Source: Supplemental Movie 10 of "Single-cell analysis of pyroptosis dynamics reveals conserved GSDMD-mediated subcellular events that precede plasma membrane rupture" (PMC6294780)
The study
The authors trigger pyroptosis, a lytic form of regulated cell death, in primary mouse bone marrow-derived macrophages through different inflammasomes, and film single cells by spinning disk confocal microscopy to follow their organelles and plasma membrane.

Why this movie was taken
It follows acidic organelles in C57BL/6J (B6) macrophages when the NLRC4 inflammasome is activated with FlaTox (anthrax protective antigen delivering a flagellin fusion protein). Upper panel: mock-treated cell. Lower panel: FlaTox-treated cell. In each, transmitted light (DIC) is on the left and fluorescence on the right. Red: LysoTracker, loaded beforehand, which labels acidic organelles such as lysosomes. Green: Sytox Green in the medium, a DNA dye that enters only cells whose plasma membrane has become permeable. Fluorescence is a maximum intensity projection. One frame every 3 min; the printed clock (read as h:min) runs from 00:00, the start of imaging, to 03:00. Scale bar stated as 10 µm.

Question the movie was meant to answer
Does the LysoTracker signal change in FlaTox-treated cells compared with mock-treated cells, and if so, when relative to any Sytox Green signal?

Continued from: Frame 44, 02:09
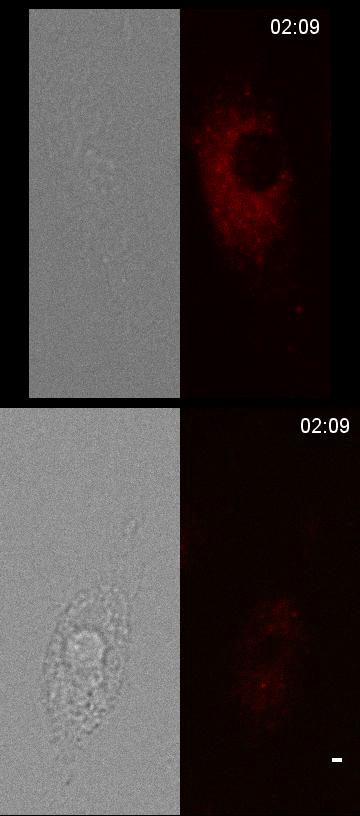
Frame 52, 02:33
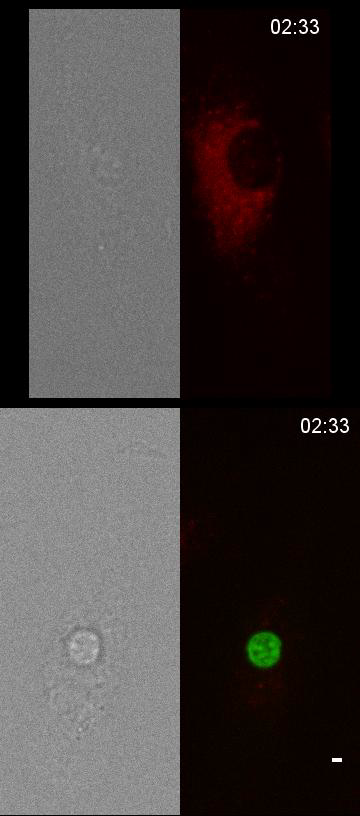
The FlaTox cell's plasma membrane is now permeable to Sytox Green, and the cell is dying by lysis. Sytox is absent at 02:09, when the ring has already gone; it is barely detectable over the nucleus at 02:12, unmistakable at 02:15 and about twice as strong at 02:18. Clear staining therefore follows ring loss by about 3 to 9 minutes, and the first trace by no more than 6. The stain keeps brightening to 02:33, as expected if dye enters through persistent openings, probably gasdermin D pores or later tears, and binds more DNA. Lysosomal failure precedes detectable Sytox entry, although ions could have crossed earlier pores before enough dye had entered to be seen.

At 02:15 a smooth, granule-free bulge, slightly wider than the nucleus, stands out from the broad end. It is probably a pyroptotic membrane balloon filled with fluid rather than organelles; it fades at 02:18 and is no longer distinct at 02:21, through rupture, collapse or loss of contrast. The coarse cytoplasm fades in DIC to a low-contrast remnant around a rounder, slightly smaller nucleus, suggesting loss of cytosol. Brighter patches within the Sytox signal probably mark dense chromatin, showing that the nucleus has not dispersed. The few remaining LysoTracker puncta also weaken. The mock cell retains LysoTracker and excludes Sytox, so neither change is explained by imaging alone.

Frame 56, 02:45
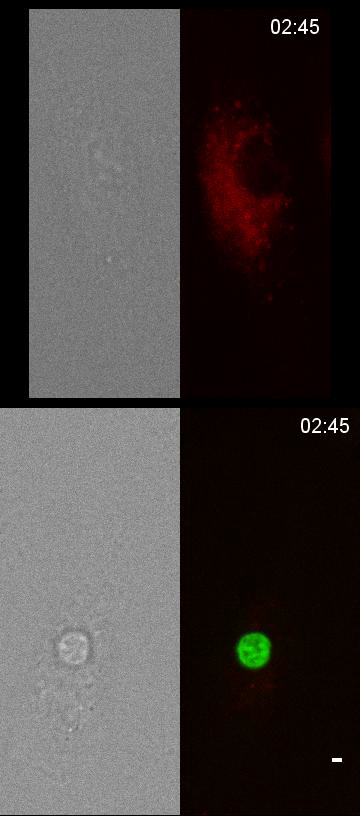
The FlaTox cell is now a permeabilised corpse whose DNA is still taking up dye. Nuclear Sytox rises by about a third from 02:33, but at roughly half the earlier rate, so it is approaching a plateau, probably because accessible DNA is nearing saturation or dye entry is nearing balance. The signal stays below the top of the display range, so clipping does not explain the slowing. The nucleus keeps its round outline, nearly the same size and its patchy chromatin pattern, so it neither fragments nor disperses. The collapsed cytoplasm beside it keeps its shape, with no re-spreading. Only traces of LysoTracker remain, and the ring does not recover, as expected if the cell can no longer restore acidity.

The mock cell still has strong LysoTracker signal around a Sytox-free nucleus. Its outlying puncta keep rearranging and become more distinct, so its organelles remain acidic and motile.

The FlaTox nucleus and remnant jump sideways and back together by up to about a third of a nuclear diameter, which a dead cell cannot do by migration, so this is stage movement. Earlier sideways displacements of that size, such as at 00:42, need not have been migration. Along the cell's long axis the corpse hardly moves, so this jitter does not explain the much larger axial shift between 01:15 and 01:30.

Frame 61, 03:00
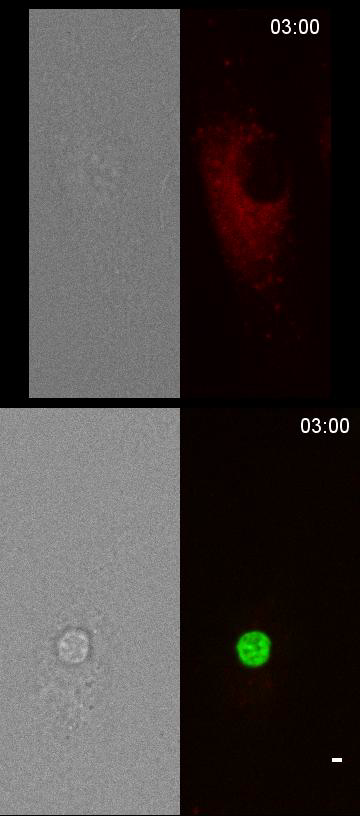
The FlaTox cell has reached a stable end state, and only the mock cell is still active. Nuclear Sytox rises by only a few per cent more and is almost flat from about 02:48, while the chromatin patches keep their pattern; this confirms the plateau approached at 02:45, and it is not caused by clipping, since the signal stays within the display range. The nucleus stays round and whole beside an unchanged cytoplasmic remnant, without fragmentation or further collapse. Its faint residual LysoTracker does not recover, as expected once ATP and ion gradients are lost.

The mock cell draws its LysoTracker-positive cytoplasm into a longer taper while outlying puncta come and go at both ends, probably through microtubule transport in and out of thin processes. Its signal is slightly dimmer but more spread out, with its total unchanged, unlike the abrupt loss in the FlaTox cell, and its nucleus excludes Sytox at three hours.

For this pair of cells, NLRC4 activation was followed by LysoTracker loss, then detectable Sytox entry minutes later. The movie cannot separate deacidification from lysosomal rupture, or exclude earlier small plasma membrane pores.

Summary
FlaTox uses acidifying endosomes to deliver flagellin. As known from other work, NAIP5–NLRC4 then activates caspase-1, and gasdermin D opens plasma membrane pores. For about two hours, the FlaTox-treated macrophage behaved like a living cell. It repeatedly contracted and spread, and LysoTracker-positive bodies rearranged around a less acidic vacuole without losing their charge. From about 01:54 its tail withdrew and its body compacted, this time without recovery. The brightest punctum was lost by 02:06 and the acidic ring by 02:09, through deacidification, membrane rupture or both. Sytox was absent at 02:09, barely detectable at 02:12 and unmistakable in the nucleus at 02:15, when a smooth, probably pyroptotic balloon also bulged briefly from the broad end. Sytox brightened through 02:33, rose about a third more by 02:45 and was almost flat from about 02:48. The cytoplasm collapsed to a low-contrast remnant around a round, whole nucleus. The mock-treated macrophage also changed shape and moved its puncta, but kept an acidic compartment and excluded Sytox to 03:00. Retraction and lysosome movement alone therefore do not identify pyroptosis.

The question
Yes. LysoTracker falls abruptly in the FlaTox cell, while the mock cell retains it with only modest changes. About two-thirds of the signal is lost between 02:06 and 02:09, and about four-fifths by 02:12. Sytox is absent at 02:09, a trace at 02:12 and clear at 02:15, so clear staining follows ring loss by about 3 to 9 minutes and the first trace by no more than 6. The frames at 02:06, 02:09, 02:12, 02:15 and 03:00 show this. The movie answers the order clearly for this pair of cells, but only partly as a general claim, with one cell per condition. It cannot separate proton loss from lysosomal rupture, or exclude earlier pores that passed ions before enough Sytox entered to be seen.

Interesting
1. Acidic organelles failed one after another: the brightest punctum was lost before the ring. Individual lysosomes may differ in damage, buffering or V-ATPase activity. Confidence is moderate, since a punctum can leave focus. Faster volumetric imaging with a pH sensor and a galectin-3 rupture reporter would test this and separate deacidification from rupture.

2. Irreversible compaction began about 12 to 18 minutes before the major LysoTracker loss. Early pores or calcium entry could drive contraction or detachment before lysosomes fail. Confidence in the order is moderate but in causation low, since earlier contractions reversed. Calcium and actin imaging in wild-type and gasdermin D-deficient cells, with myosin inhibition, would test it.

3. The acidic bodies surrounded a less acidic vacuole for two hours. It could be a macropinosome or a phagosome maturing by lysosome fusion. Confidence in a vacuole is moderate, but in a toxin link low, because it was present at 00:00. Fluid-phase dextran, LAMP1 labelling and imaging from before toxin addition in many cells would identify it.

